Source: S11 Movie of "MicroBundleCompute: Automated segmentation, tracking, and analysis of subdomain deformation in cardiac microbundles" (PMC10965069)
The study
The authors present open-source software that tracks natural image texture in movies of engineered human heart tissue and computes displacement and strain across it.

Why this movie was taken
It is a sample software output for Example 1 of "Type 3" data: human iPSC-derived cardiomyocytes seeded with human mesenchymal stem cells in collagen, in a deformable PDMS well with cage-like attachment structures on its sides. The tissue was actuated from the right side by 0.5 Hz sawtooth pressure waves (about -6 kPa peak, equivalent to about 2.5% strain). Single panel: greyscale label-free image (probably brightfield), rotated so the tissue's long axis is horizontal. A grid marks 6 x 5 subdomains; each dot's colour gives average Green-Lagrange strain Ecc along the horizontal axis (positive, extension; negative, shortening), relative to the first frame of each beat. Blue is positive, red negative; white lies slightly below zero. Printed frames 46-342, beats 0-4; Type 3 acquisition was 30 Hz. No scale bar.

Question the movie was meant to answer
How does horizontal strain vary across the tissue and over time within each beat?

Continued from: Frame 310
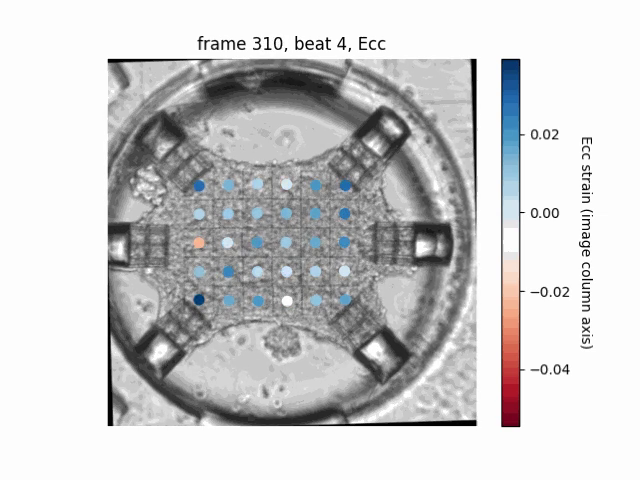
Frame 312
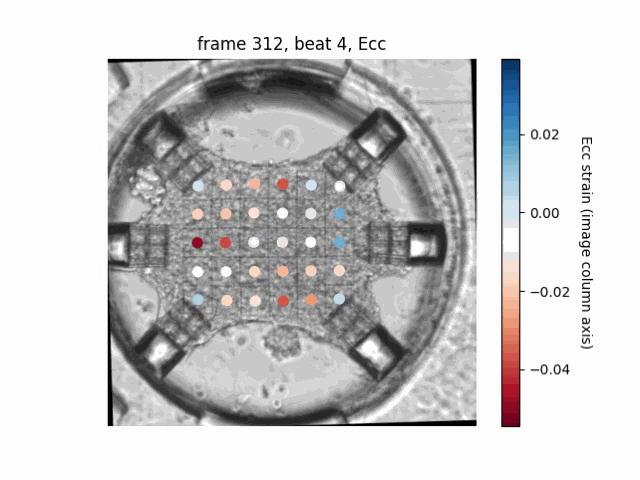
The right wall snaps back a fifth time, again 60 frames (2 s) after the last, and unloads a sheet whose contraction has already levelled off. The right cages jump inward within 67 ms, and most regions lose about 1.5-4% of strain. Elastic recoil probably drives this broad loss, while the earlier contraction still shows in where it ends: tissue at the left middle cage goes from about -2.4% to -5%, and its inner neighbour and the fourth column's outer rows reach nearly -4%. The left middle cage is let halfway back as long-axis tension drops, and the upper and lower left cages stay drawn in.

Over the last three snaps the left middle tissue has started progressively shorter yet ended about equally short. That fits a similar twitch caught later in its course each time, perhaps with a limit to how far this tissue can shorten.

Tissue facing the right middle cage enters the snap about 2% extended and drops only to about 1.4%, with little peak during the blur. Its extension therefore mostly predates the snap, which favours real stretching by contracting neighbours over a blur artefact.

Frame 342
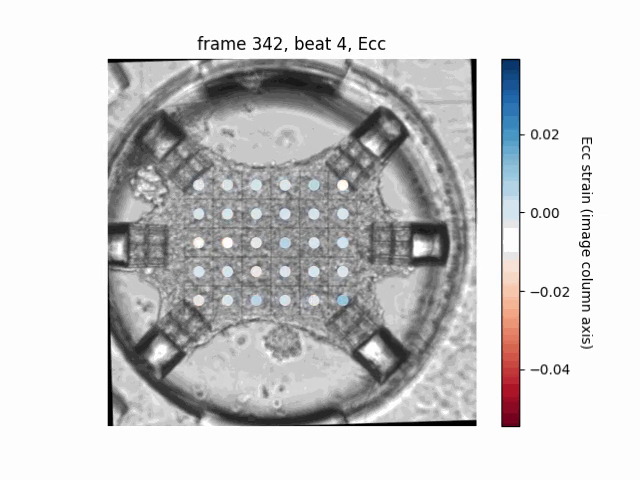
The cardiomyocytes relax again, after which the wall's slow ramp draws the sheet back almost to its starting length. Tissue at the left middle cage stays near -5% for about 0.13 s after the snap, lengthens rapidly to about -2.5% over the next 0.17 s, then creeps to within about 1% of its start as the right cages move steadily outward. The fourth column's outer rows also recover, and the left cages swing back to rest during the fast phase.

As in the previous cycle, the upper right corner shortens, to a little past -2%, while those regions lengthen, and tissue facing the right middle cage gives up most of its extension. This repeated exchange supports relaxing muscle releasing its neighbours, although viscoelastic recovery may contribute. The rapid lengthening comes 58 frames after the last one, about two frames earlier against the load, as onset did, so the twitch is still advancing steadily.

One load cycle after the reset, most regions lie within about 1% of their starting length, so the deformation is largely reversible. Small leftovers, such as about +1% at the lower right corner, could be tracking drift or the small difference in load phase.

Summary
Engineered heart muscle hangs between six anchors while a pressure wave moves its right side every 2 s. During each ramp (for example frames 46-70, about 0.8 s), the right cages creep outward, the left ones hold still, and the sheet stretches by mostly 0.5-2%, probably through passive loading of collagen, cell junctions and titin. The right wall then snaps back near frames 72, 132, 192, 252 and 312, and most of the sheet shortens within about 0.1 s, largely by elastic recoil.

A second event overlaps this. Once per cycle the left cages, which the load does not visibly move, are drawn inward by up to a tenth of the right wall's travel for about 0.55 s. Some regions shorten while others lengthen, and the right cages stop advancing or slow. This is most likely a cardiomyocyte twitch. It starts with the snap in beat 0 and before it from beat 1 on (frames 71, 129, 187, 245, 303). As it ends, the left cages return and the tissue lengthens quickly, then slowly with the ramp. By frame 342 most regions are within about 1% of their starting length.

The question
The movie answers the question, within limits. Strain is uneven and its pattern repeats. Each beat runs from near zero (46) through broad extension (70) and, from beat 1, mixed strain (130, 190, 250, 310) to shortening (192-193, 252-253), then back toward zero (342). Tissue by the left middle cage shortens most, slightly past -5%, followed by its inner neighbour and the fourth column's outer rows, past -4%. Tissue facing the right middle cage stays about 1.5-2.5% extended during this shortening.

Motion blur makes values near the upper right cage uncertain, above all in beat 0. Each beat has its own mid-ramp reference, so values are relative. Strain alone cannot separate contraction from recoil, but movement of the left cages helps to.

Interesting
1. The twitch repeats every 58 frames (1.93 s, about 0.52 Hz) while the load repeats every 60, so contraction starts and relaxes about two frames earlier in each cycle. I am fairly confident, since both onset and relaxation show it over four intervals. The rhythm may be spontaneous or separately paced. In earlier work, mechanical pacing of a cardiomyocyte took about 15 minutes to establish (PMC5797104), so a longer recording with calcium imaging could show whether the load eventually captures this tissue.

2. Contraction before release shortens some regions while stretching others. Calcium imaging, with and without a myosin inhibitor such as blebbistatin, would confirm that the movement of the left cages is active, and give the purely passive strain map.

3. Left middle tissue shortens most in every cycle while right middle tissue is stretched. Cardiomyocyte density, alignment or collagen stiffness may differ between them. The pattern is fairly secure, its cause is not, and driving only the right side could contribute. Staining sarcomeres and collagen, mapping stiffness and actuating from the left would help.

